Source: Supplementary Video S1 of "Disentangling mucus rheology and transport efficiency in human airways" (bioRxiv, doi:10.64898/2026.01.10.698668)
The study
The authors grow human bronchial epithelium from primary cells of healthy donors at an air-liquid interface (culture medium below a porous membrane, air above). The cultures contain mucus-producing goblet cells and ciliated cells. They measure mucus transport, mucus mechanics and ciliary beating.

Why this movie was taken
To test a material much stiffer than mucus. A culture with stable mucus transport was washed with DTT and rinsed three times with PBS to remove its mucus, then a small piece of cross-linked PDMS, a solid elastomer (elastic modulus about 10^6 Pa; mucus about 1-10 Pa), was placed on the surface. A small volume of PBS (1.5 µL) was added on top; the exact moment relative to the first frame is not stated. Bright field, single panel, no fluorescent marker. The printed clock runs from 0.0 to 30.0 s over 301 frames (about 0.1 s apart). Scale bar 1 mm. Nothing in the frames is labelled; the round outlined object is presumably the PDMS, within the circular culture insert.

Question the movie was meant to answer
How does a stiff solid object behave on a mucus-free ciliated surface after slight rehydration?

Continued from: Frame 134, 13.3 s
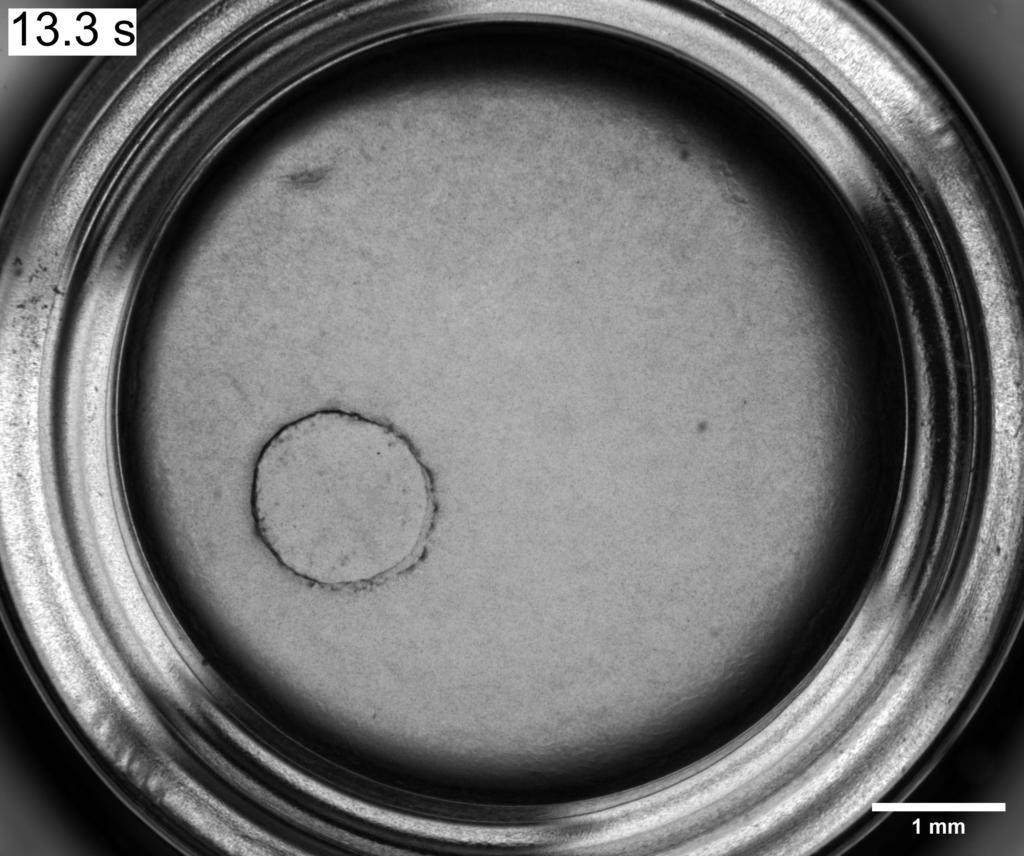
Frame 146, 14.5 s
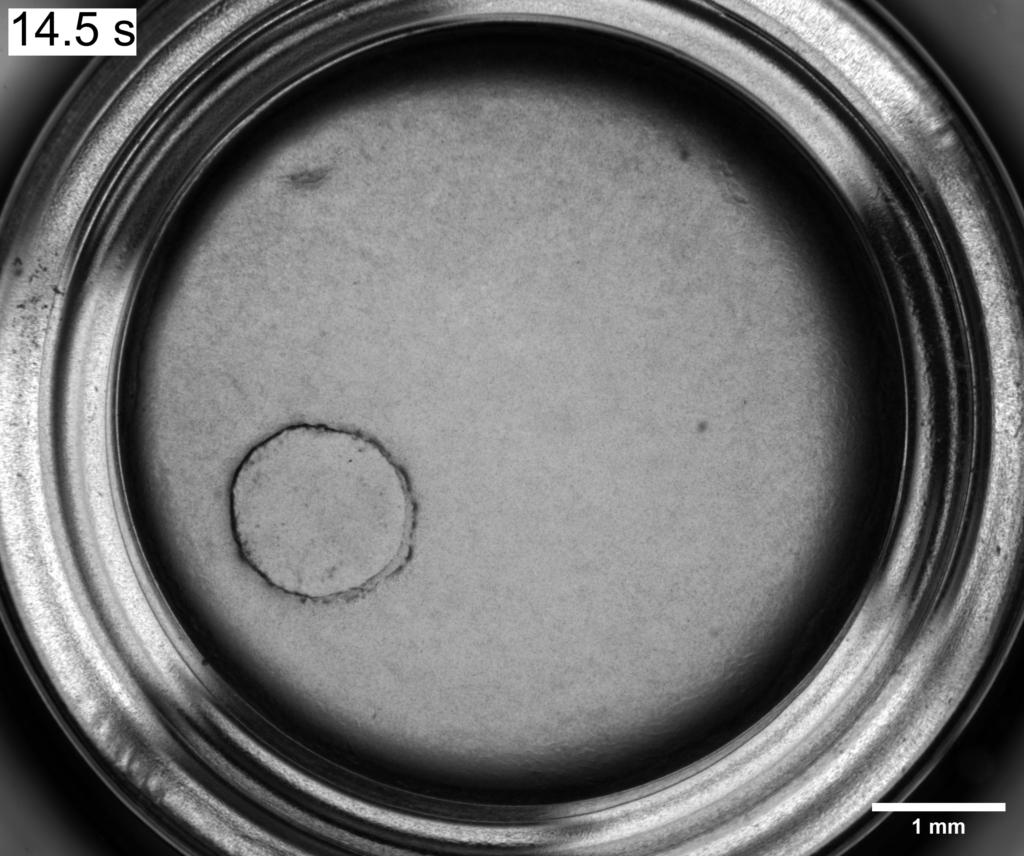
The epithelium still carries the PDMS disc outward, but its drive is slightly weaker here and less even across the disc. The disc covers about 0.19 mm in 1.2 s, near 155 µm/s against 180 before, with steps that shorten a little without a stop. Its specks and rim knot turn roughly 7° counterclockwise, so the spin is rising again. The right flank of its path still crosses the cells near 225 µm/s, while the left falls from about 140 to 85.

This pattern suggests that one side is being held back rather than the other pushed harder. Cilia under the left flank may beat more weakly or in another direction, or the ragged rim, now on that side and toward the rear, may drag through a thinner film. The slowing is modest and could prove local.

The disc is about 1.6 mm from the insert's centre, with 0.65–0.7 mm to the wall. A meniscus pulling it wallward should speed it up, which is not seen, though deeper liquid near the wall could weaken ciliary coupling.

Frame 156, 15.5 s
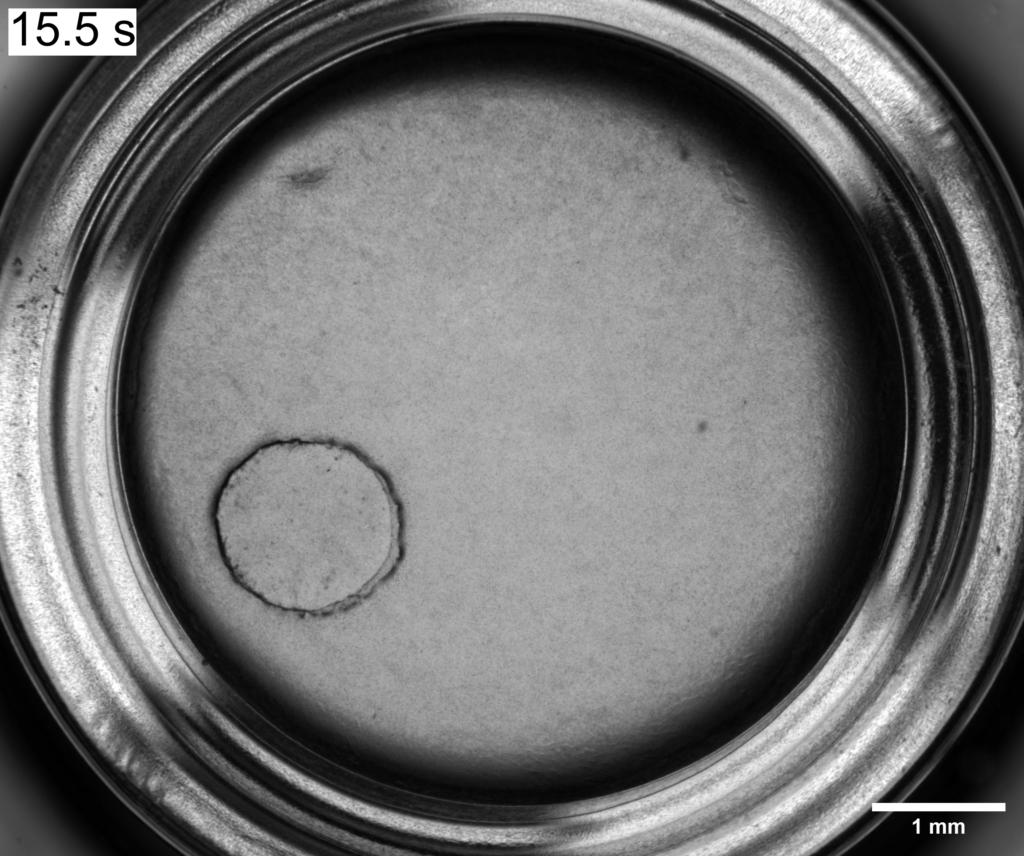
The epithelium still moves the PDMS disc outward without a pause, but more of its push now goes into turning. The disc travels about 0.16 mm in 1.0 s, near 160 µm/s, so the recent slowing has not continued. Its specks and rim knots rotate together by 8–10° counterclockwise, a faster rate than before and close to the early spin. The right flank of its path therefore crosses the cells near 260 µm/s and the left near 60.

The fast side has now sped up as well, so my earlier idea that only the left flank was being held back looks too simple. A difference in ciliary drive across the disc fits better: cilia under the two flanks probably beat with different strength or direction, though rim drag or PBS shear could add torque.

The disc is about 1.75 mm from the insert's centre, with roughly 0.5 mm to the wall. Its travel includes a small counterclockwise component around the insert, the same sense as its spin, perhaps an early sign that the drive is turning along the wall.

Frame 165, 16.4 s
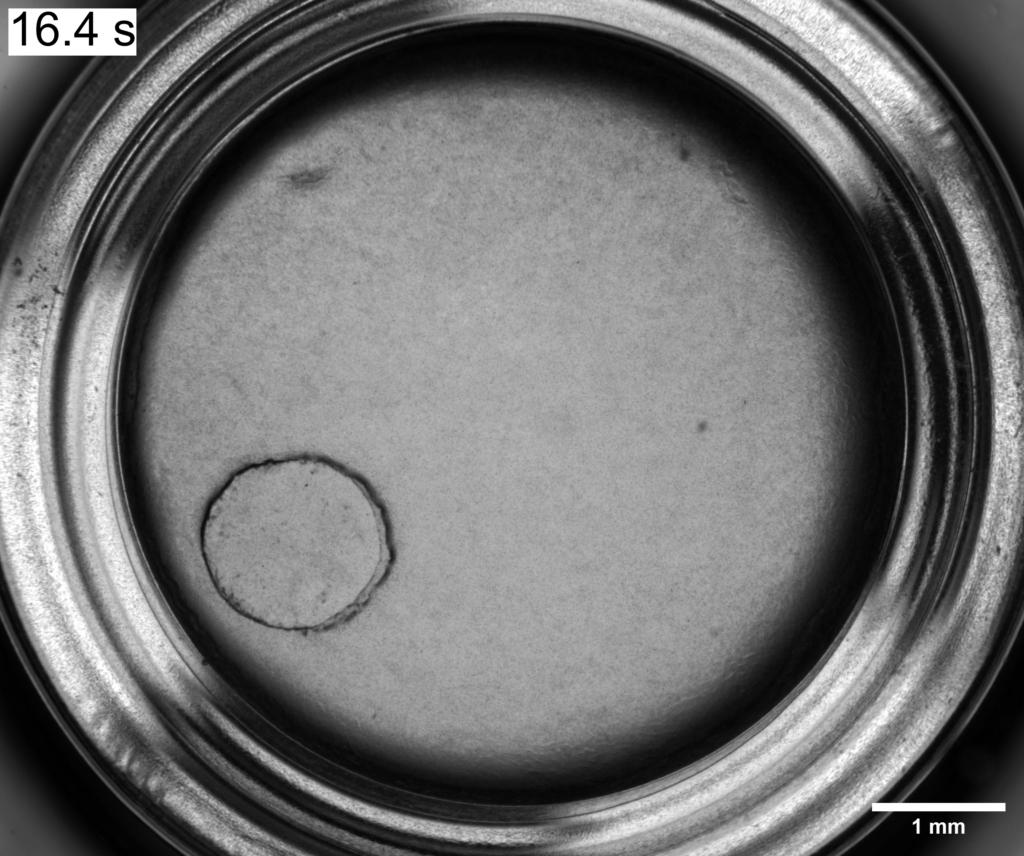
The epithelium carries the PDMS disc faster again, about 190 µm/s against 150–160 before, while its unequal pushes turn it faster too. The disc travels 0.17 mm in 0.9 s without a pause, and its specks and rim knots rotate together by about 10° counterclockwise. The flank on the right of its path, partly facing the wall, crosses the cells near 310 µm/s, while the opposite flank moves at about 65.

The sideways component has grown: the disc's centre goes about 0.15 mm outward and roughly 0.08 mm counterclockwise around the insert. This strengthens the idea that the drive bends along the wall here. Specks in the liquid at the margin run counterclockwise around the insert at about 600 µm/s, the same turn the disc is making. Cilia under the wall-facing flank probably push harder or in a more wall-parallel direction, which would both steer and spin the disc, with the margin stream helping.

About 0.35–0.4 mm remains to the wall. The gain in speed shows no loss of ciliary coupling, and a meniscus pull may be adding to it.

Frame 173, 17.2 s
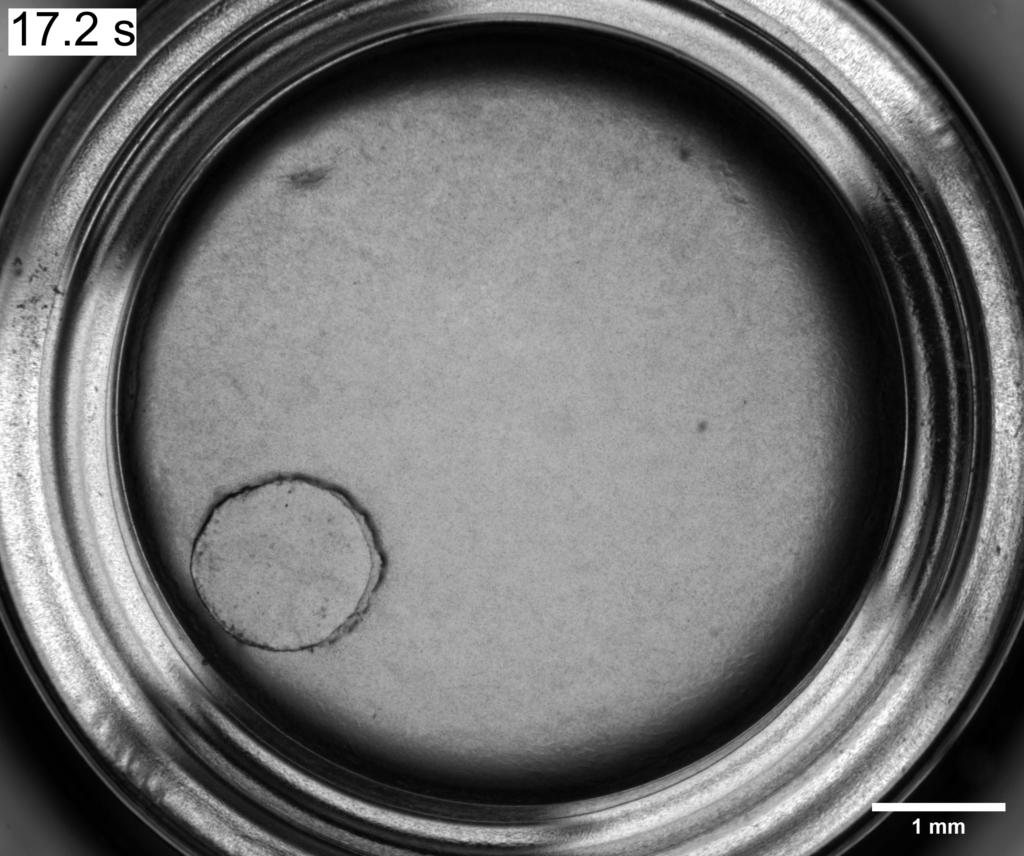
The epithelium shows no loss of drive as the PDMS disc nears the wall, and transport is turning further along it. The disc travels about 0.18 mm in 0.8 s, near 225 µm/s against roughly 190 before, in smooth steps. Its specks and rim knots turn together by about 10° counterclockwise, the fastest spin so far. The wall-facing flank crosses the cells near 370 µm/s, the opposite flank near 80.

Motion around the insert has risen from about 85 to 130 µm/s, and outward motion from about 170 to 185. A meniscus pull may therefore be starting, but a purely radial pull should neither move the disc along the wall nor spin it. Stronger or more wall-parallel ciliary beating beneath the outer flank better explains these changes together. The liquid it drives along the margin, where drifting specks still run counterclockwise, probably acts in the same sense.

About 0.2–0.25 mm remains to the wall, so contact has not occurred.

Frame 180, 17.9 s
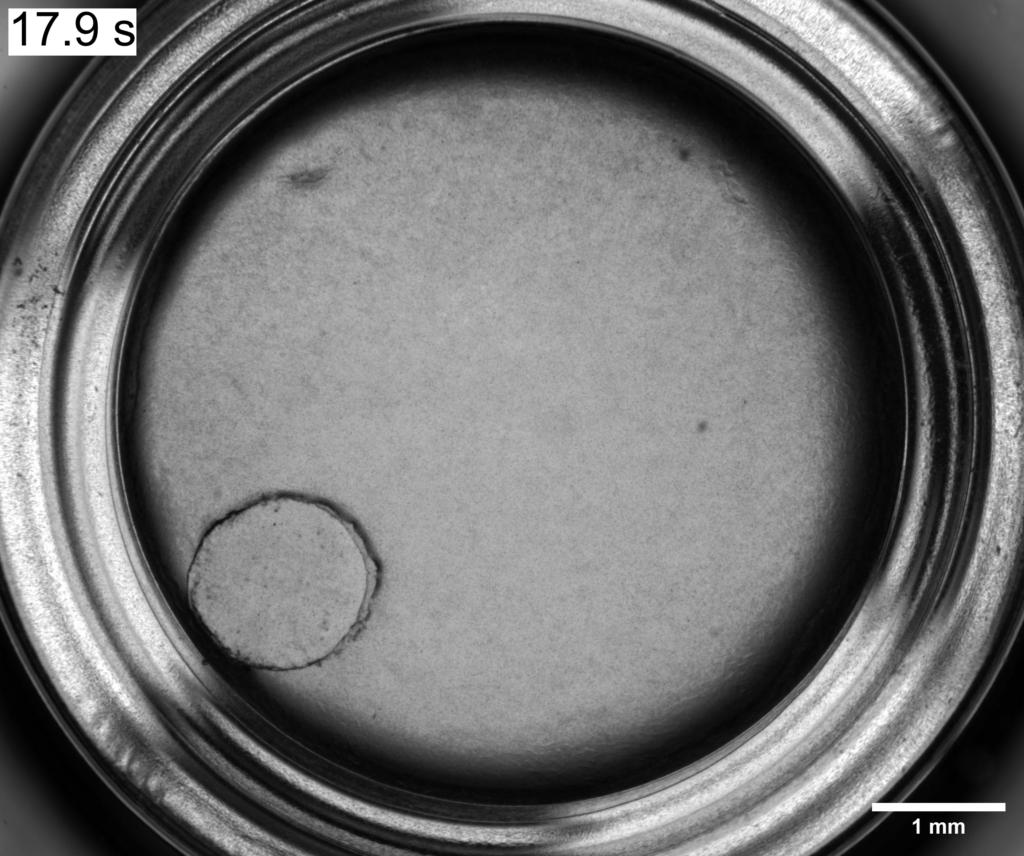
The epithelium still drives the PDMS disc hard, and more of its transport now runs along the wall. The disc travels about 0.15 mm in 0.7 s, near 210 µm/s and without a visible stall. Motion around the insert rises from about 130 to 145 µm/s, while outward motion eases from 185 to roughly 150. Its top speck and rim knot turn together by 6–8° counterclockwise, so the spin is little changed.

The wall-facing flank still crosses the cells near 330 µm/s and the inner flank near 80. Rolling along the wall would do the opposite, holding back the outer edge and spinning the disc clockwise, so wall friction is not yet steering it. Cilia beating more wall-parallel beneath the outer flank remain the likeliest drive, helped by the counterclockwise stream of liquid along the margin.

Roughly 0.1 mm is left. The dark meniscus just ahead of the disc is starting to widen, which suggests that the disc is meeting the wall liquid. Its outward motion eases rather than quickens, so any capillary pull is not dominant. Shading at the wall makes first contact hard to judge.

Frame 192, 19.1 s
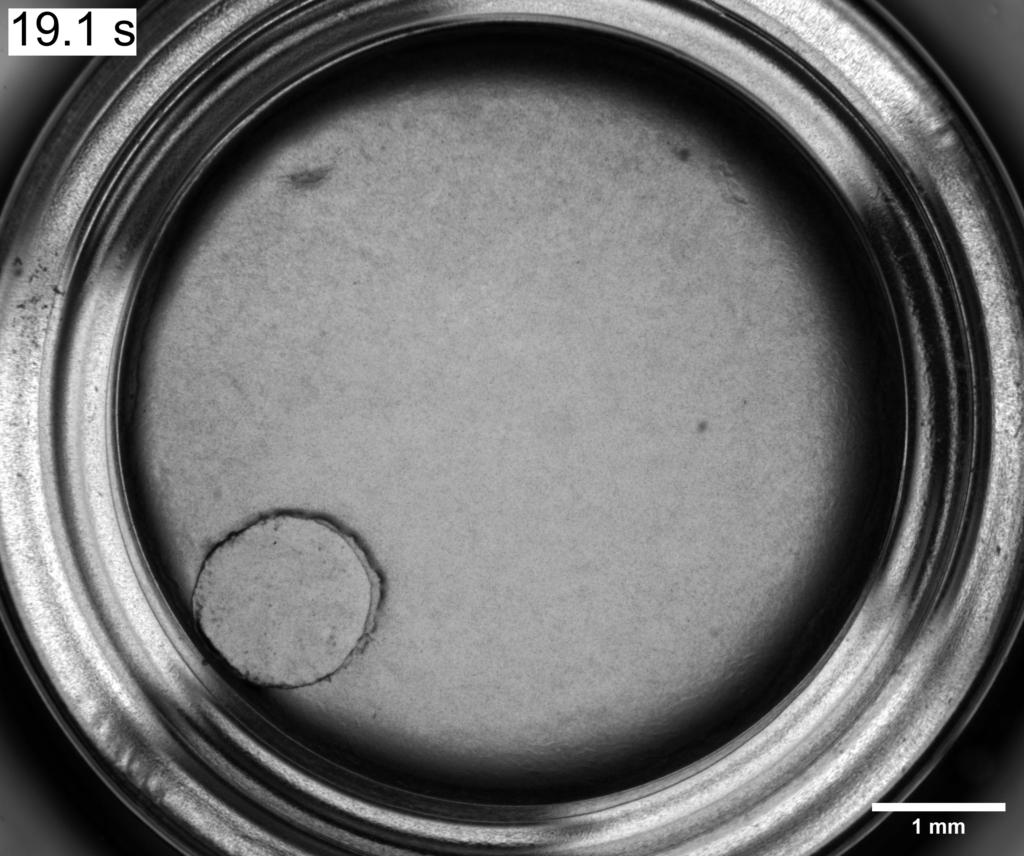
The epithelium's outward push now appears to be opposed at the wall, so the PDMS disc slides more slowly along it. The disc travels about 0.14 mm in 1.2 s, averaging near 120 µm/s against 210 before. Outward motion nearly ends after about 0.6 s, while slower counterclockwise travel along the wall continues.

The spin also fades: specks and rim knots turn only about 4° counterclockwise, mostly early on. The wall-facing flank therefore drops from about 330 to roughly 160 µm/s, while the inner flank changes little. Friction or a thin, sheared liquid layer at the wall should brake just that side, opposing both travel and spin. Drifting specks away from the swirl's core still run counterclockwise at about 600 µm/s, so the main drive has not failed; the braking is local to the disc. A speck near the core does slow, from nearly 300 to 200 µm/s, so the flow is not wholly unchanged.

The meniscus ahead of the disc keeps widening, which fits the disc joining the wall liquid. Shading hides the rim, so direct contact is likely but unproven.

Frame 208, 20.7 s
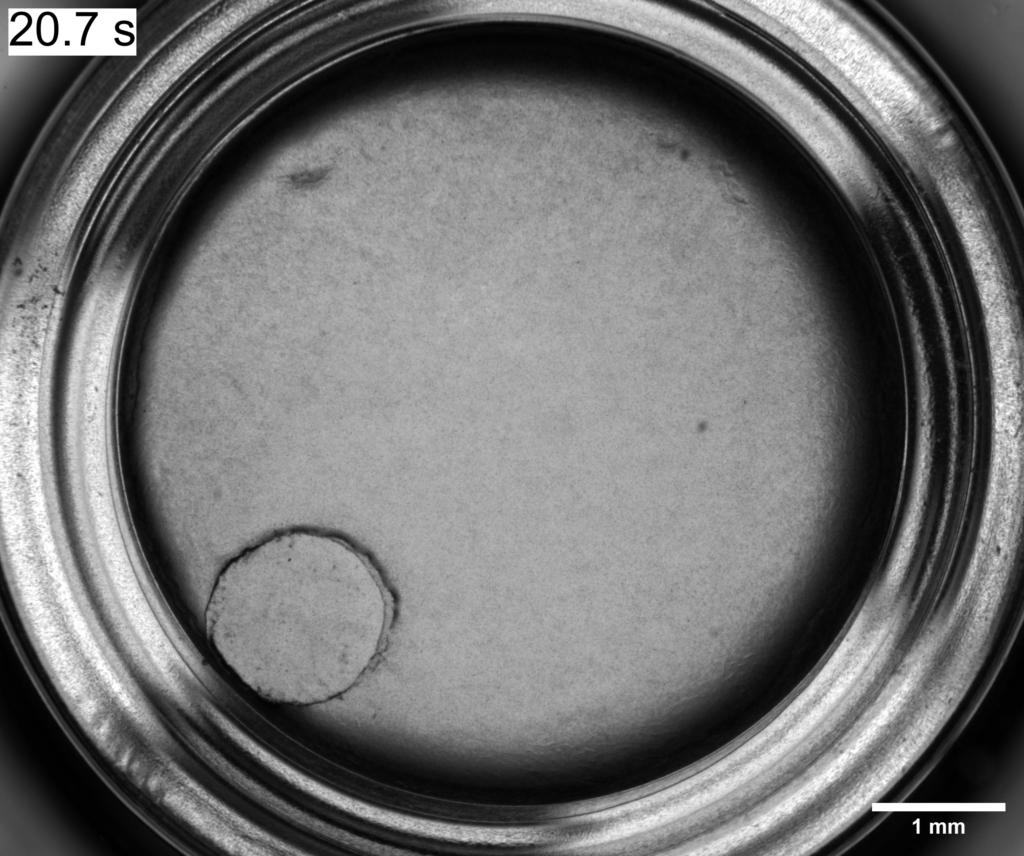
The epithelium now drives the PDMS disc steadily around the insert's edge, with the wall apparently setting the path. The disc slides about 0.17 mm in 1.6 s, near 105 µm/s, in even steps without a stall. Its centre stays about 2.2–2.3 mm from the insert's centre, so essentially all of this travel is counterclockwise along the wall. This supports confinement by the wall or its meniscus rather than loss of ciliary drive.

The disc's specks and rim knot turn by no more than 1–2°, so wall-facing and inner flanks cross the cells at about the same speed. A disc rolling on the wall without slipping would have turned about 14° clockwise over this distance. It therefore slides, probably on a lubricating liquid film. The counterclockwise torque from the cilia may be balanced by drag at the wall, leaving a net push along it; more even beating beneath the disc could also explain the absent spin.

Specks in the margin liquid run in the same counterclockwise sense at about 600 µm/s, several times faster than the disc. The stream probably helps to push it, and the disc is being held back by the wall or the cells beneath.

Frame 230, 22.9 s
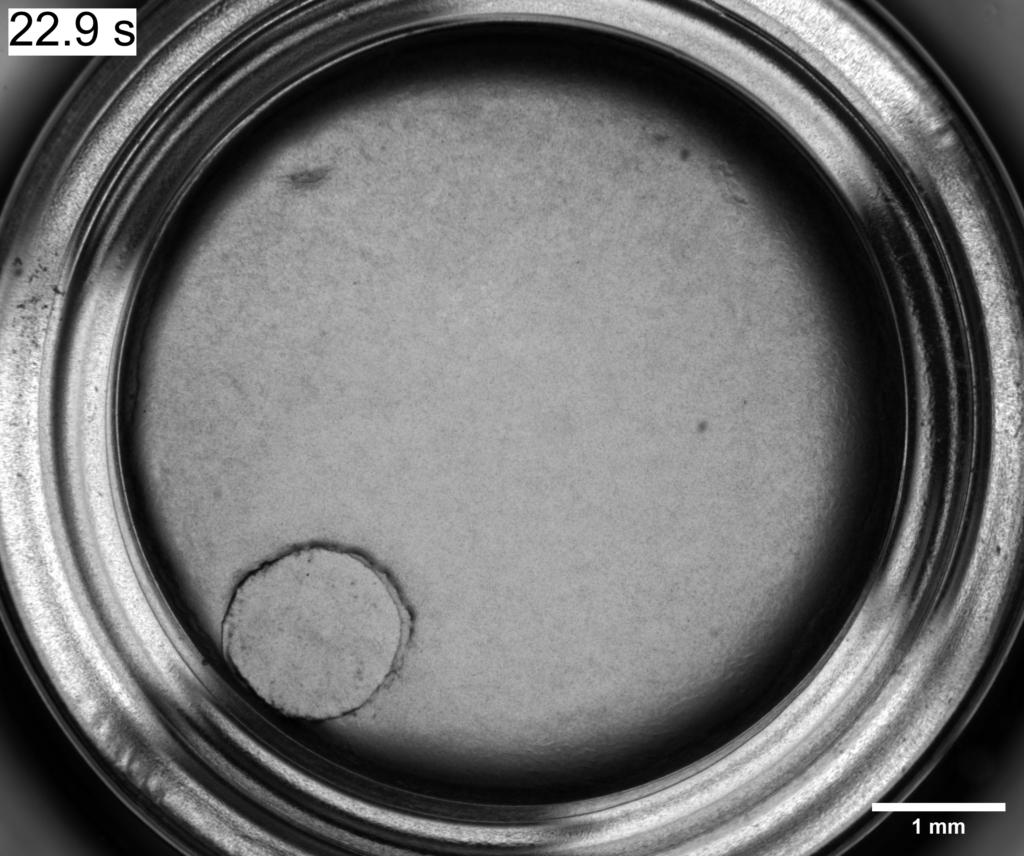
The epithelium still pushes the PDMS disc counterclockwise along the wall, but the disc is slowing. It slides about 0.17 mm in 2.2 s, averaging near 75 µm/s against 105 before. It does not stop, and its later steps are slightly shorter. Its centre stays at the same distance from the insert's centre. Since 19 s its specks and rim knot have turned only about 3° clockwise, the rolling sense, where slip-free rolling would have given nearly 30°.

Travel and spin are therefore not traded against each other here, as seemed likely earlier. Specks in the liquid away from the swirl's core still run counterclockwise at about 600 µm/s, so the sheet as a whole has not lost its drive. Wall drag has probably risen locally, perhaps as the liquid film at contact thins, or the cilia beneath the disc beat more weakly or less along the wall. A radial meniscus pull could press it harder against the wall without driving it along.

A larger faint speck near the opposite edge drifts counterclockwise at only some tens of µm/s. It drifted clockwise earlier, from about 8 to 15 s, so it probably sits in a small local eddy and is a poor gauge of the margin flow.

